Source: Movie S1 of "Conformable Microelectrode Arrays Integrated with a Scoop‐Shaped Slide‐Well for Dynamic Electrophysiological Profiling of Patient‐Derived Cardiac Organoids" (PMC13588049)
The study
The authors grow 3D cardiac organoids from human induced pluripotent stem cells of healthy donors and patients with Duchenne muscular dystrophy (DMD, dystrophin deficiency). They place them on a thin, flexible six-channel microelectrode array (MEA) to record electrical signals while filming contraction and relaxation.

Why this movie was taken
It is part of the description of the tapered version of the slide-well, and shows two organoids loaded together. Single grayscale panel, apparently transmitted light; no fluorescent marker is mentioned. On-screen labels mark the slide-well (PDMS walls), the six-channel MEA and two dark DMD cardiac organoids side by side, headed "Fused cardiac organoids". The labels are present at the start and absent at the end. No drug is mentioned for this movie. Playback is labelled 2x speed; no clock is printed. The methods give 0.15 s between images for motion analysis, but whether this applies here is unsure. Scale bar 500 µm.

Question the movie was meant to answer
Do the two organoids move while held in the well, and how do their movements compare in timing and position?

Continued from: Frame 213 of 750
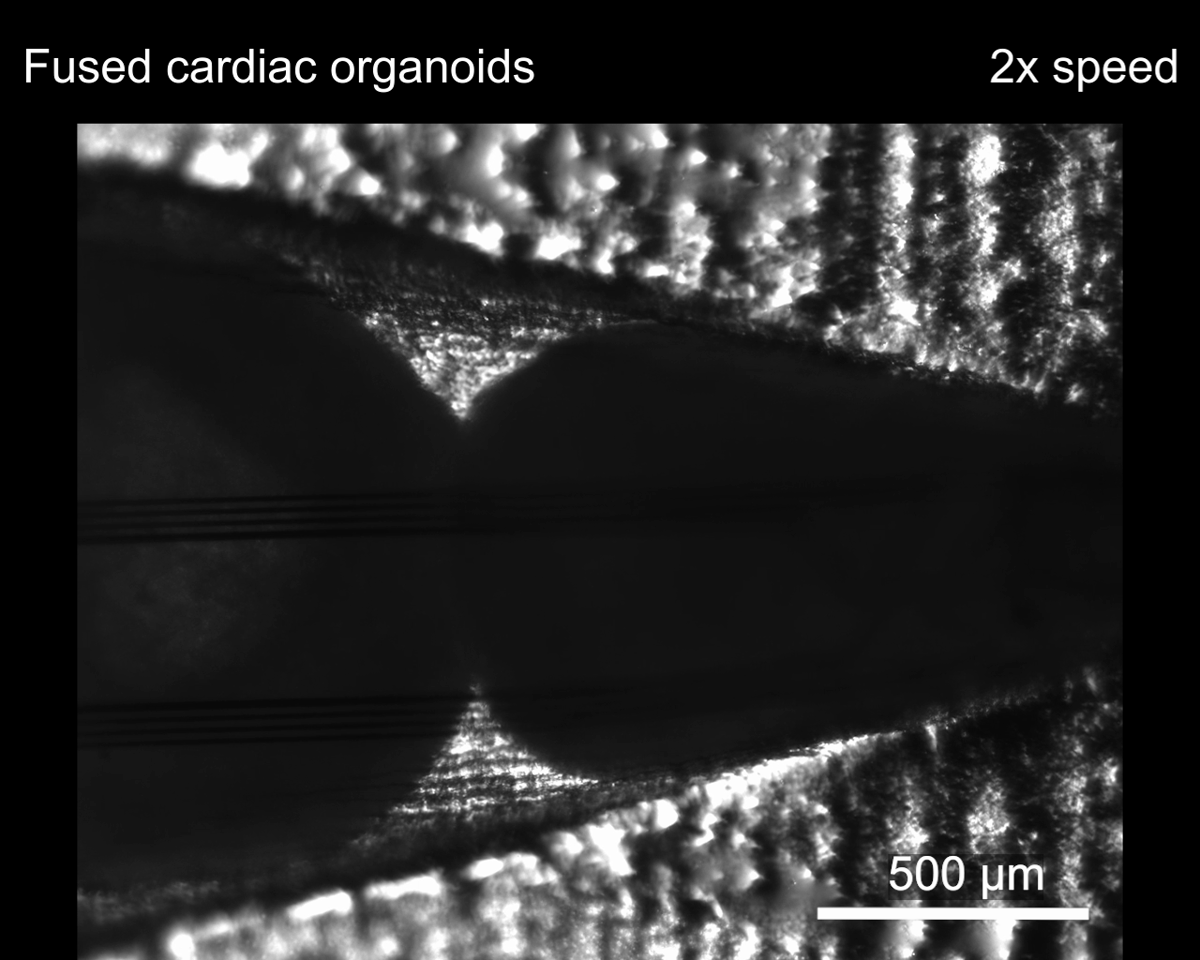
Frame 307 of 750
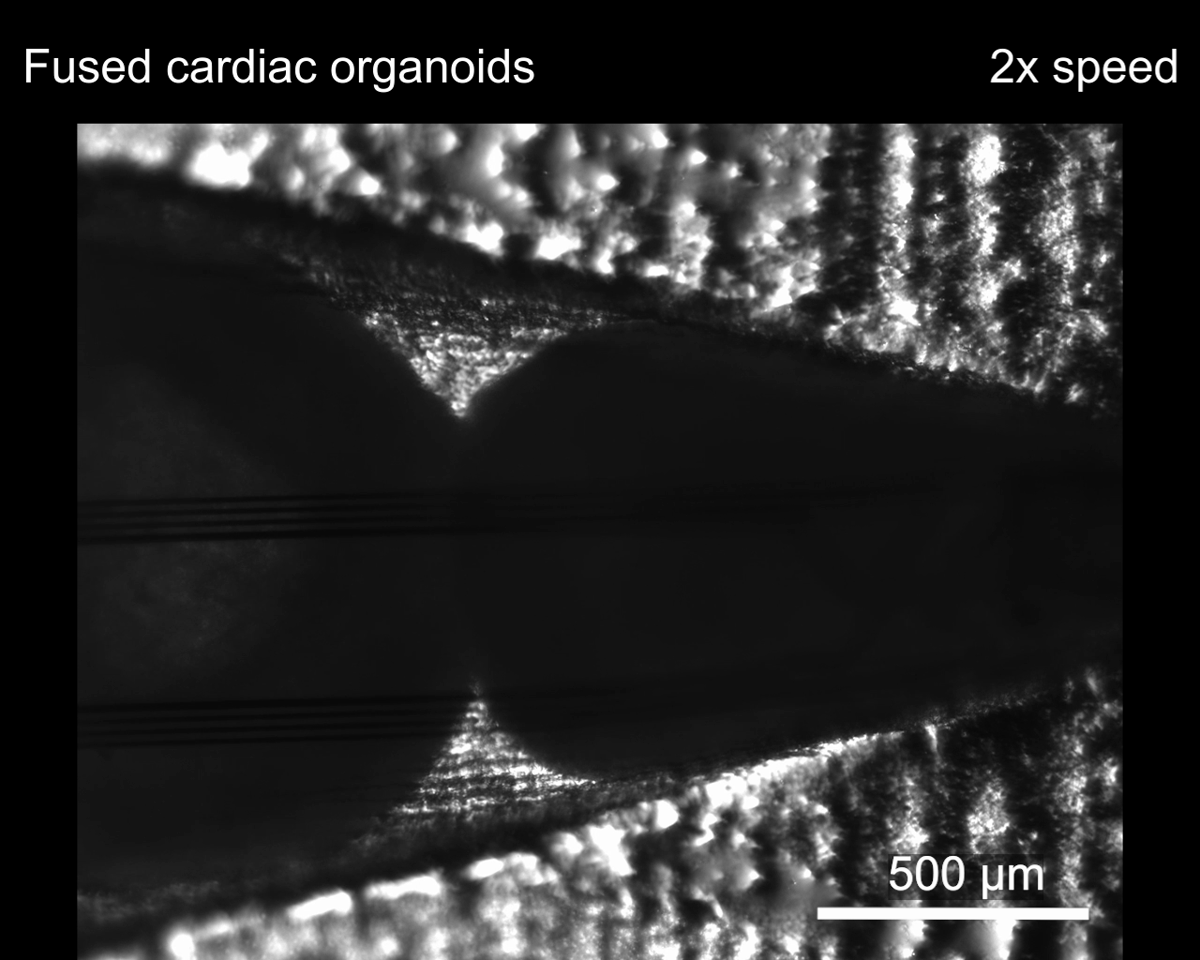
The pair has finished relaxing and is now resting. The narrow-end organoid's shoulder makes a last return of about 5 µm toward the PDMS wall over the first 30 frames or so, and after that both shoulders, the neck and both wedges hold still. The return to nearly the pre-beat outline shows that the shortening was reversible; the shoulders settle within about 3 µm of where they began, slightly nearer the walls. Calcium in the cardiomyocytes is probably back at its diastolic level, with few cross-bridges attached.

The previous contraction and most of its recovery spanned about 35 frames, and no second beat of any visible size follows in this interval. The pair therefore seems to beat infrequently, with a pause well over twice as long as the beat. Slow pacemaker depolarisation or activations failing to spread could explain this, and neither can be blamed on dystrophin loss here. A second beat is needed to judge rhythm and whether both organoids move together again.

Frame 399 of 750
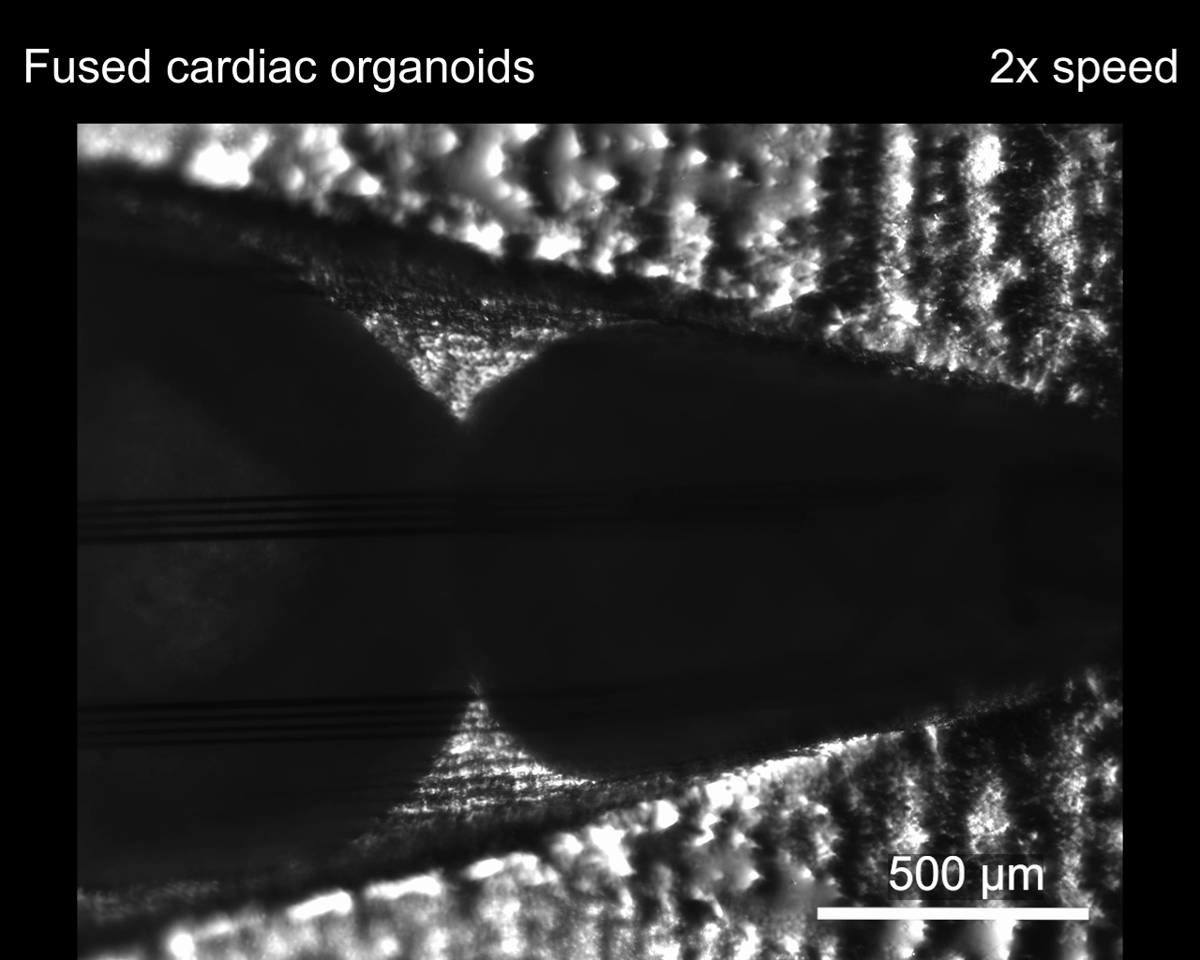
The pair is starting a second contraction after a long rest. Both organoids hold their resting outline until about frame 397. By the current frame the wide-end organoid's facing shoulder has drawn in about 6 µm, a third of what it moved in the first beat, and a gap is opening along the opposite wall hundreds of micrometres from the neck. The narrow-end organoid's shoulder has moved only about 3 µm from the same PDMS wall as before, well under a tenth of its first stroke, and its wedge tip has deepened by about 5 µm. This is probably early shortening as calcium rises, though a weaker beat would look alike.

The wide-end organoid again moves ahead of its neighbour, as in the first beat. With the narrow-end tissue barely displaced, passive pulling is a poor explanation, and excitation starting in the wide-end organoid becomes more likely. An outline cannot show how the signal reaches the other side.

About 220 frames separate the two onsets, which supports slow, spontaneous beating. A single interval cannot show whether the rhythm is regular.

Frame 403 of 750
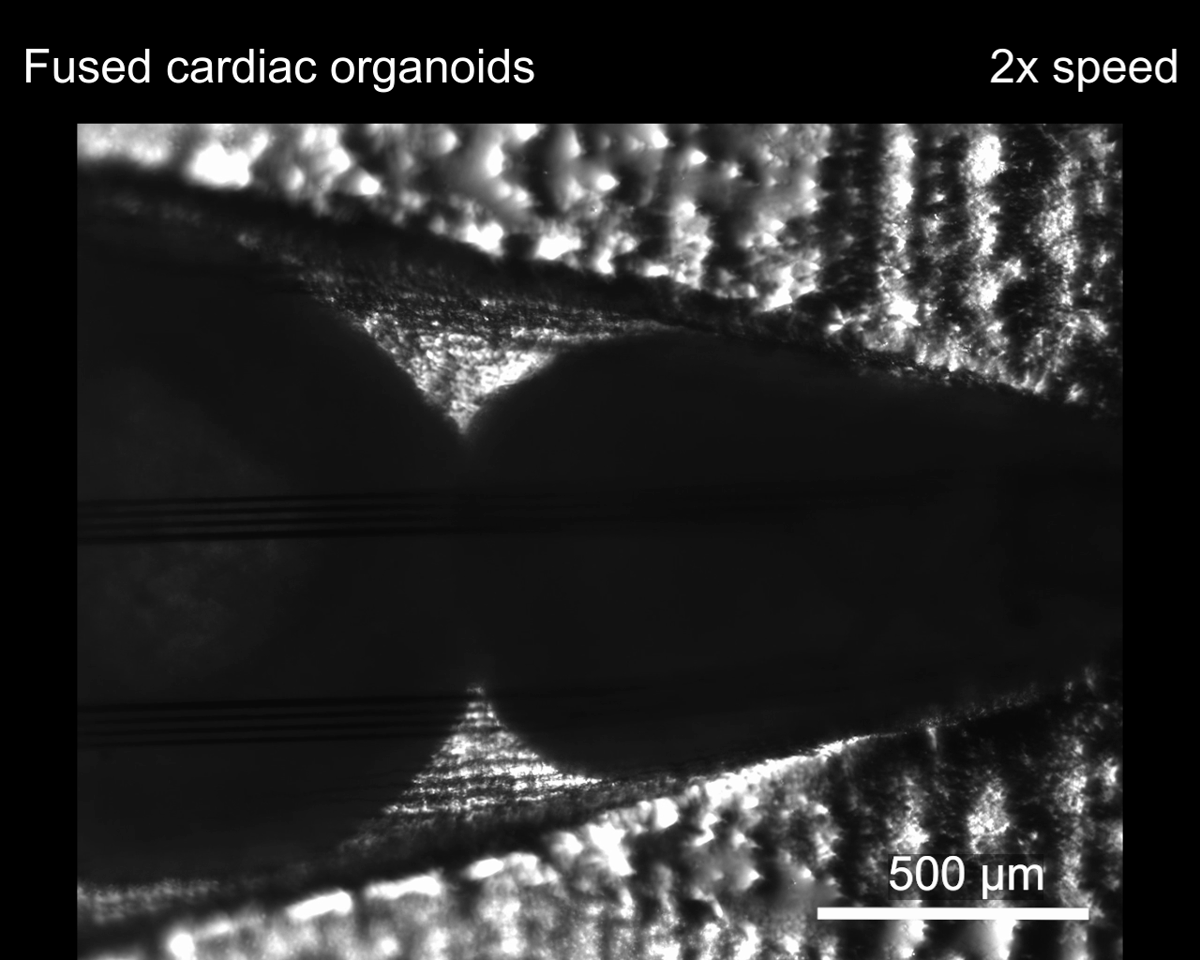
The second contraction is now in full shortening, so frame 399 caught its early phase and was not a weaker beat. The narrow-end organoid's shoulder withdraws roughly another 34 µm from the same PDMS wall, and the wedge tip cuts about 25 µm deeper into the neck. The tip moves faster before frame 401 than after it, so its advance is already slowing. This probably reflects a fast, shared calcium rise, with motion tapering as the tissue loads its elastic matrix and the walls. No edge has begun to return.

The opposite side draws in as well, by about 8 µm at the narrow-end organoid's other shoulder and about 11 µm at the wide-end organoid's. The much smaller stroke on the narrow-end organoid's opposite side repeats the lopsided pattern and points to a fixed cause, such as wall contact or tissue arrangement, more than to chance differences in which cells fired.

The wide-end organoid also widens a sliver along the opposite wall hundreds of micrometres from the neck. That favours its own contraction over simple tugging, although whether action potentials cross the neck is still unshown.

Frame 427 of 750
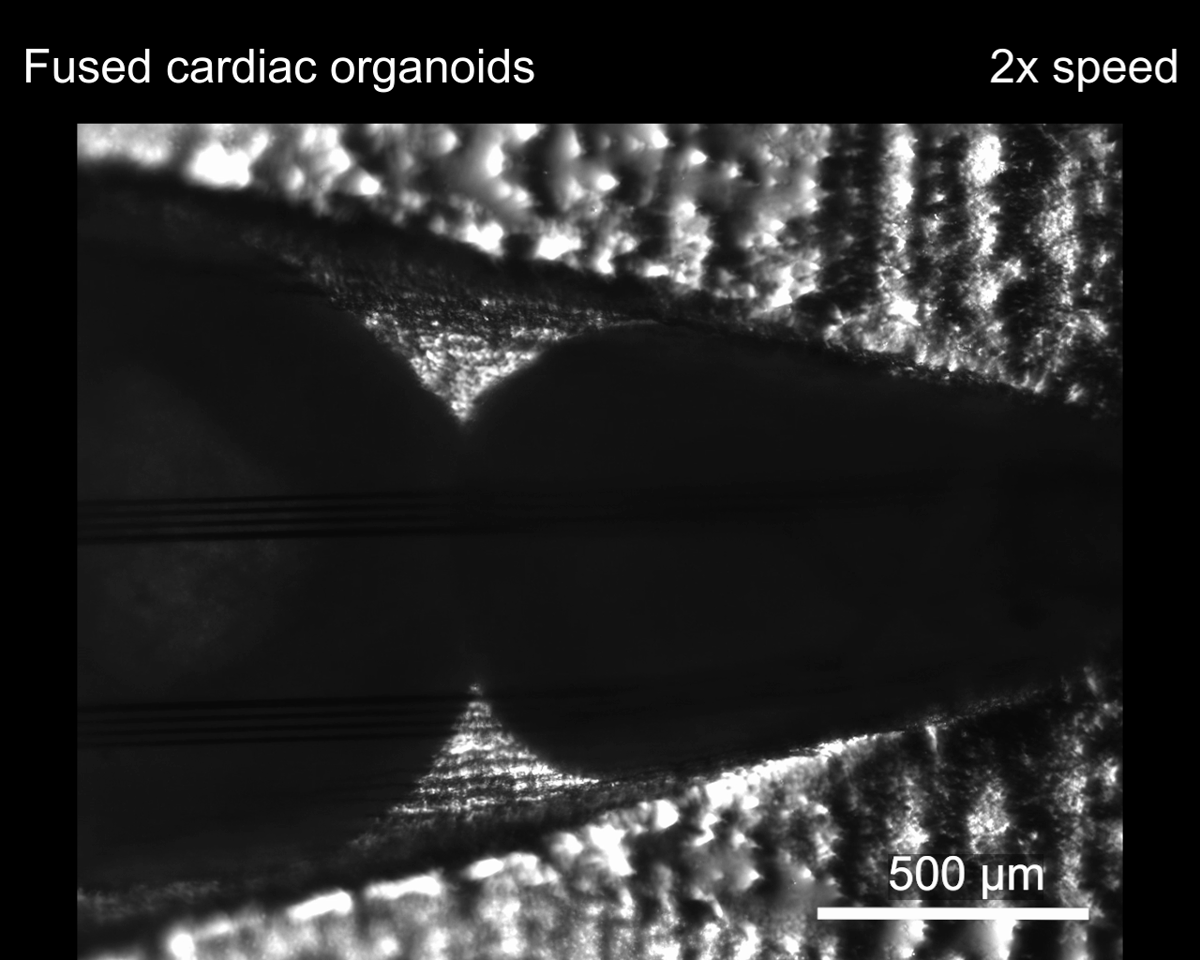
The pair peaks and then relaxes for the second time. The narrow-end organoid's shoulder shortens about another 10 µm and holds near its deepest at about frames 407–411, probably while cross-bridge force balances the stretched matrix. It then eases back toward the same PDMS wall by some 40 µm, and the wedge tip retreats by about 33 µm, most of the way to rest. Fast shortening, a brief plateau and a slower return repeat the first beat's course, with nearly the same stroke. This fits a repeatable calcium transient, with reuptake and cross-bridge detachment setting the return.

The wide-end organoid relaxes over the same frames, refilling the sliver along the opposite wall far from the neck, and is half recovered a few frames before most of its neighbour. Starting early and returning early in two beats strengthens the case that excitation reaches the wide-end tissue first, but outlines cannot exclude mechanical triggering or show action potentials crossing the neck.

The narrow-end organoid's opposite shoulder again moves about 14 µm in all, less than a third of the other side, and peaks late, near frames 413–415. Its smaller, delayed motion still favours fixed restraint, tissue arrangement or later activation there.

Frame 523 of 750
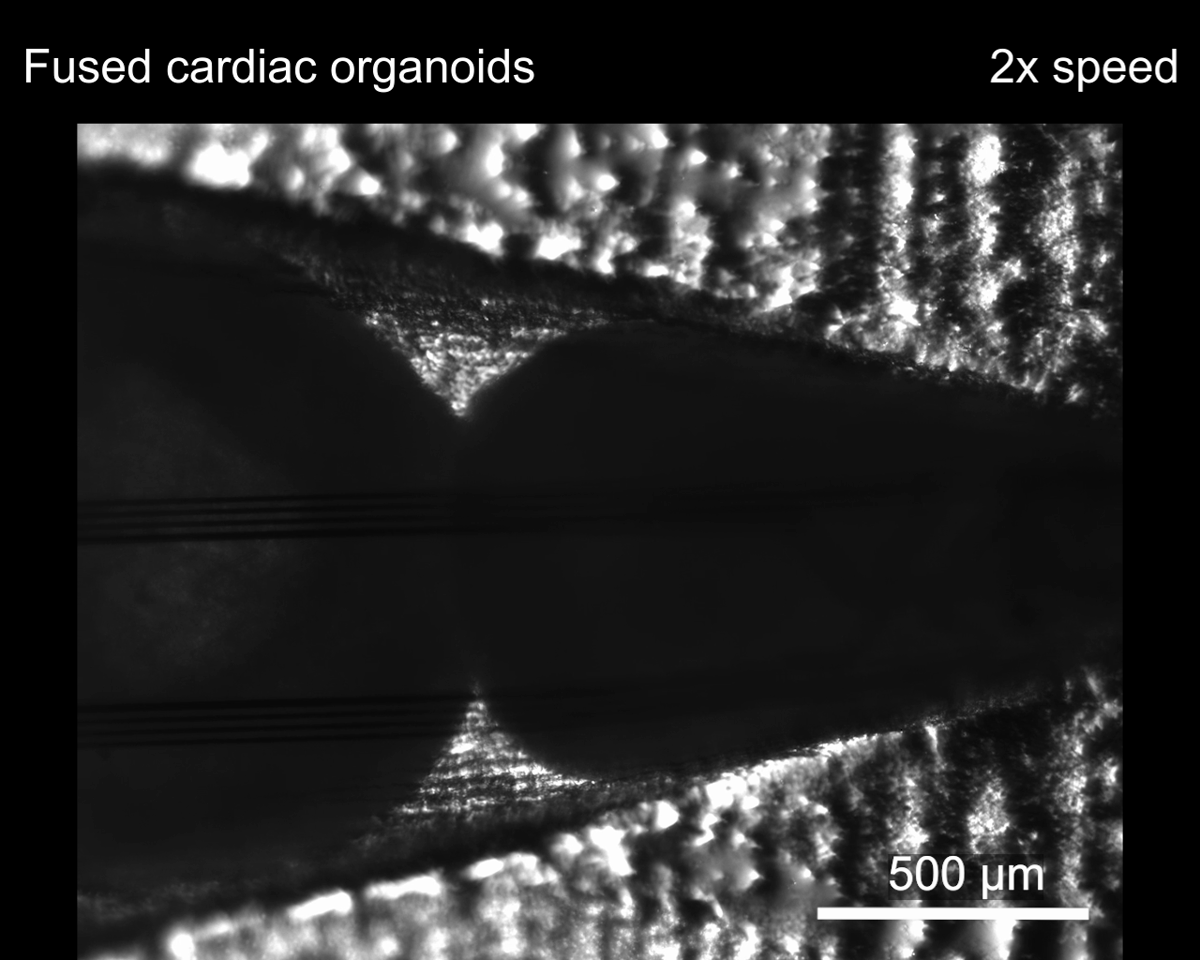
The pair completes its second relaxation and settles into another long rest. Between frames 427 and about 443, the narrow-end organoid's shoulder makes most of its last return of under 10 µm toward the PDMS wall, closing the thin end of that wedge, while its opposite shoulder returns about 6 µm. After a last creep of a few micrometres, both shoulders, the neck and both wedges hold still to frame 523. This slow tail probably reflects the last calcium being cleared and the remaining cross-bridges detaching while the stretched tissue recoils. The wide-end organoid makes only a last few micrometres of return and then keeps its resting outline, so neither beats without the other.

No further beat occurs in this interval, so the pause fits the slow beating already seen. If the first interval of about 220 frames were to repeat, the next contraction would begin near frame 620, so its absence so far says nothing about irregular rhythm. The second full recovery leaves the shoulders only 1–3 µm nearer the walls than before the beat, so the pair keeps its place in the well.

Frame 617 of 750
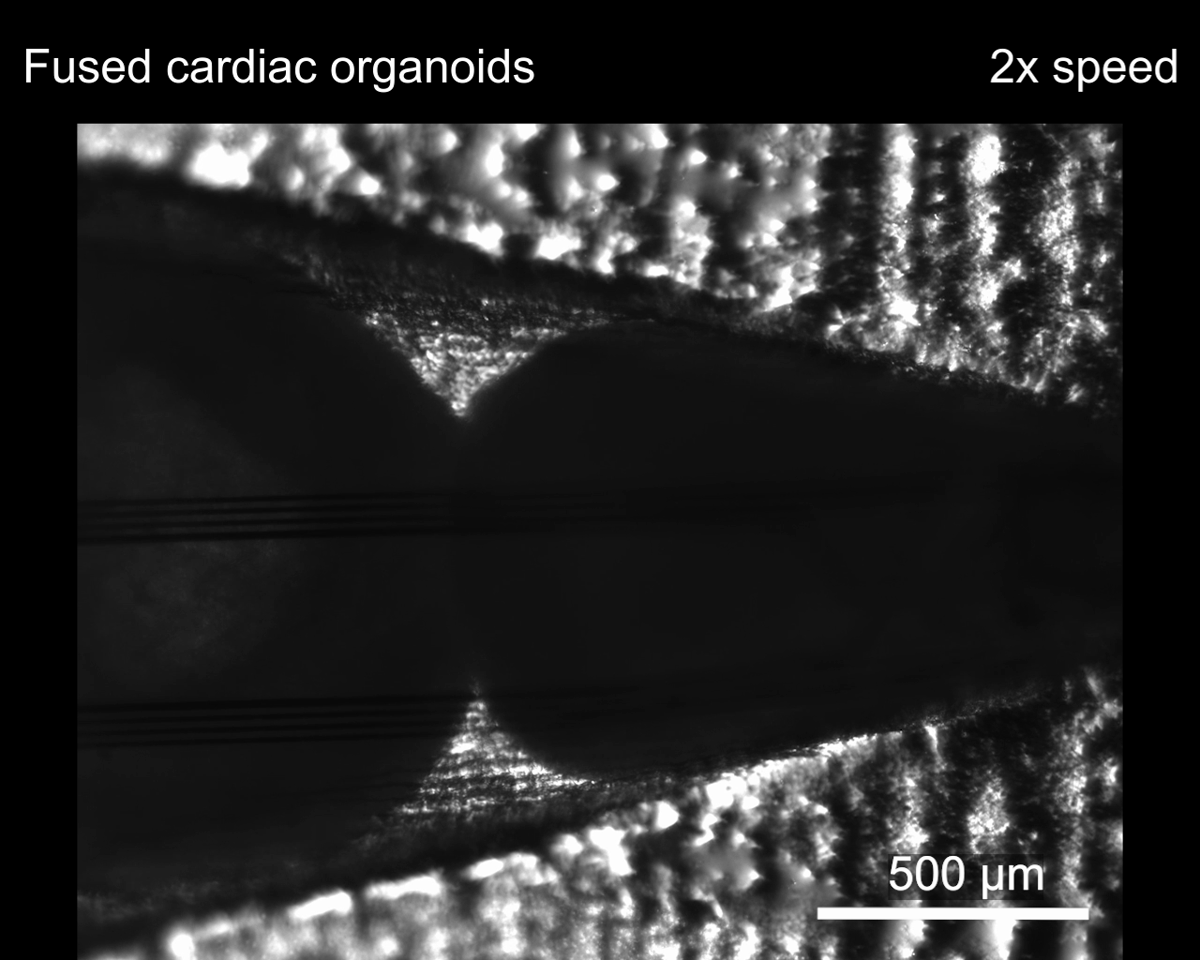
The pair stays at rest, with no contraction in either organoid: both shoulders, the neck and both wedges keep the outline they reached after the second relaxation. Calcium in the cardiomyocytes is probably still at its diastolic level, perhaps while pacemaker-like cells drift slowly toward threshold, which an outline cannot show.

This pause has now lasted about 175 frames since the last return ended near frame 443, about as long as the pause between the first two beats. Frame 399 caught the second beat early, so an equal interval would put the third onset at about frame 620, almost now. The absence of an early beat so far is compatible with a regular slow rhythm but does not establish it. The wide-end organoid also shows no contraction of its own during the wait, so the two still share their silence as well as their beats. That fits a common trigger, without showing that action potentials cross the neck.

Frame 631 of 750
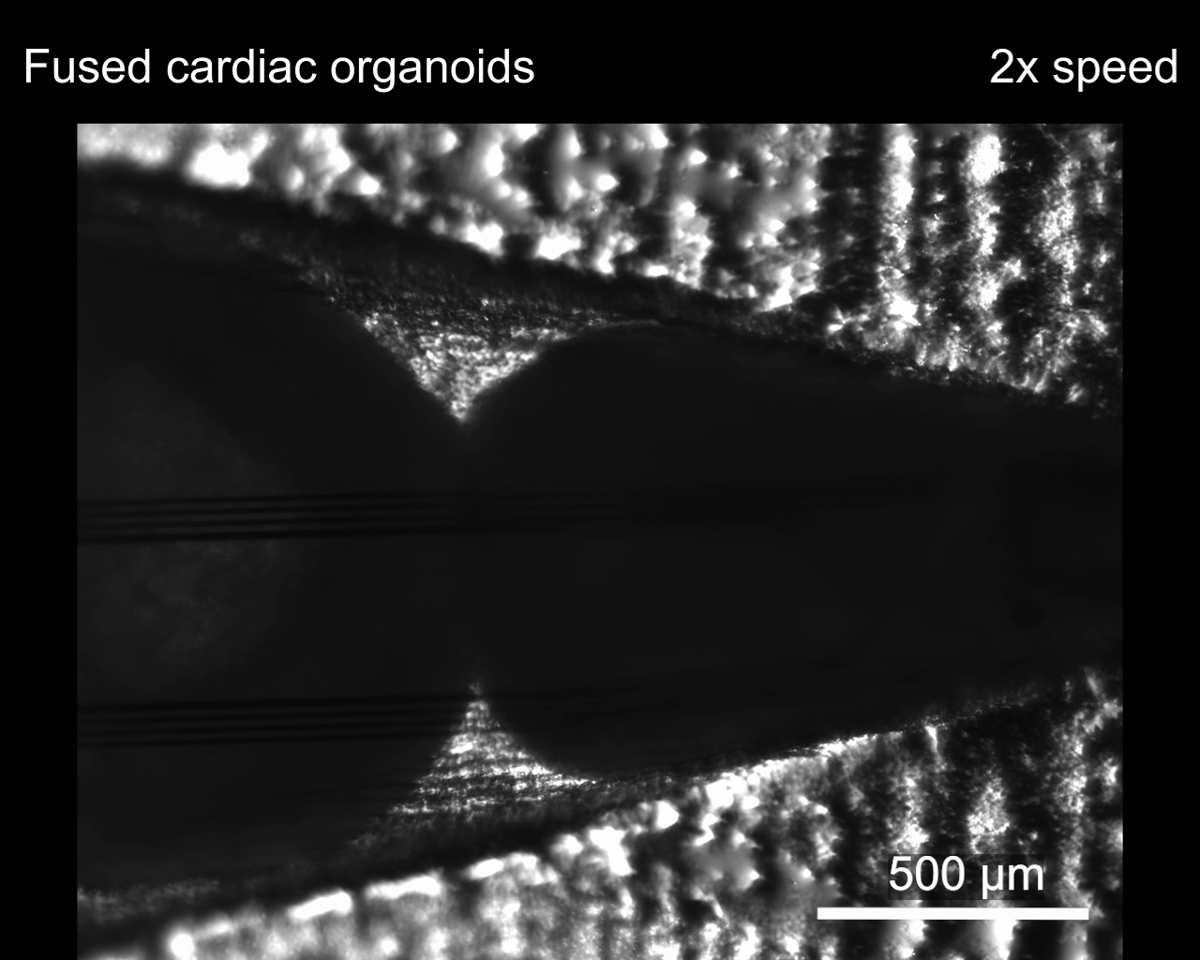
The pair is starting its third contraction, probably as a calcium rise engages cross-bridges in both organoids. The wide-end organoid moves first: at frame 629 its facing shoulder has drawn in by just under 1 µm while its neighbour's shoulder is still at rest. By 631 it has retreated about 8 µm, nearly half of what it moved in earlier beats, and has opened thin slivers along both walls, one of them roughly 600 µm from the neck. The narrow-end organoid's shoulder has eased about 7 µm from the same PDMS wall as before, only about a sixth of its earlier stroke, and the wedge tip has deepened by a similar amount.

So much movement far away, while its neighbour has barely shifted, is hard to explain as the narrow-end organoid simply pulling, and favours active contraction of the wide-end tissue. It has now been ahead at the start of all three beats, which suggests that the dominant pacemaker lies there or that excitation reaches it first.

This onset comes about 230 frames after the second, against about 220 before. The near match suggests a fairly regular slow pacemaker driving both, though two intervals are few and outlines cannot show action potentials crossing the neck.

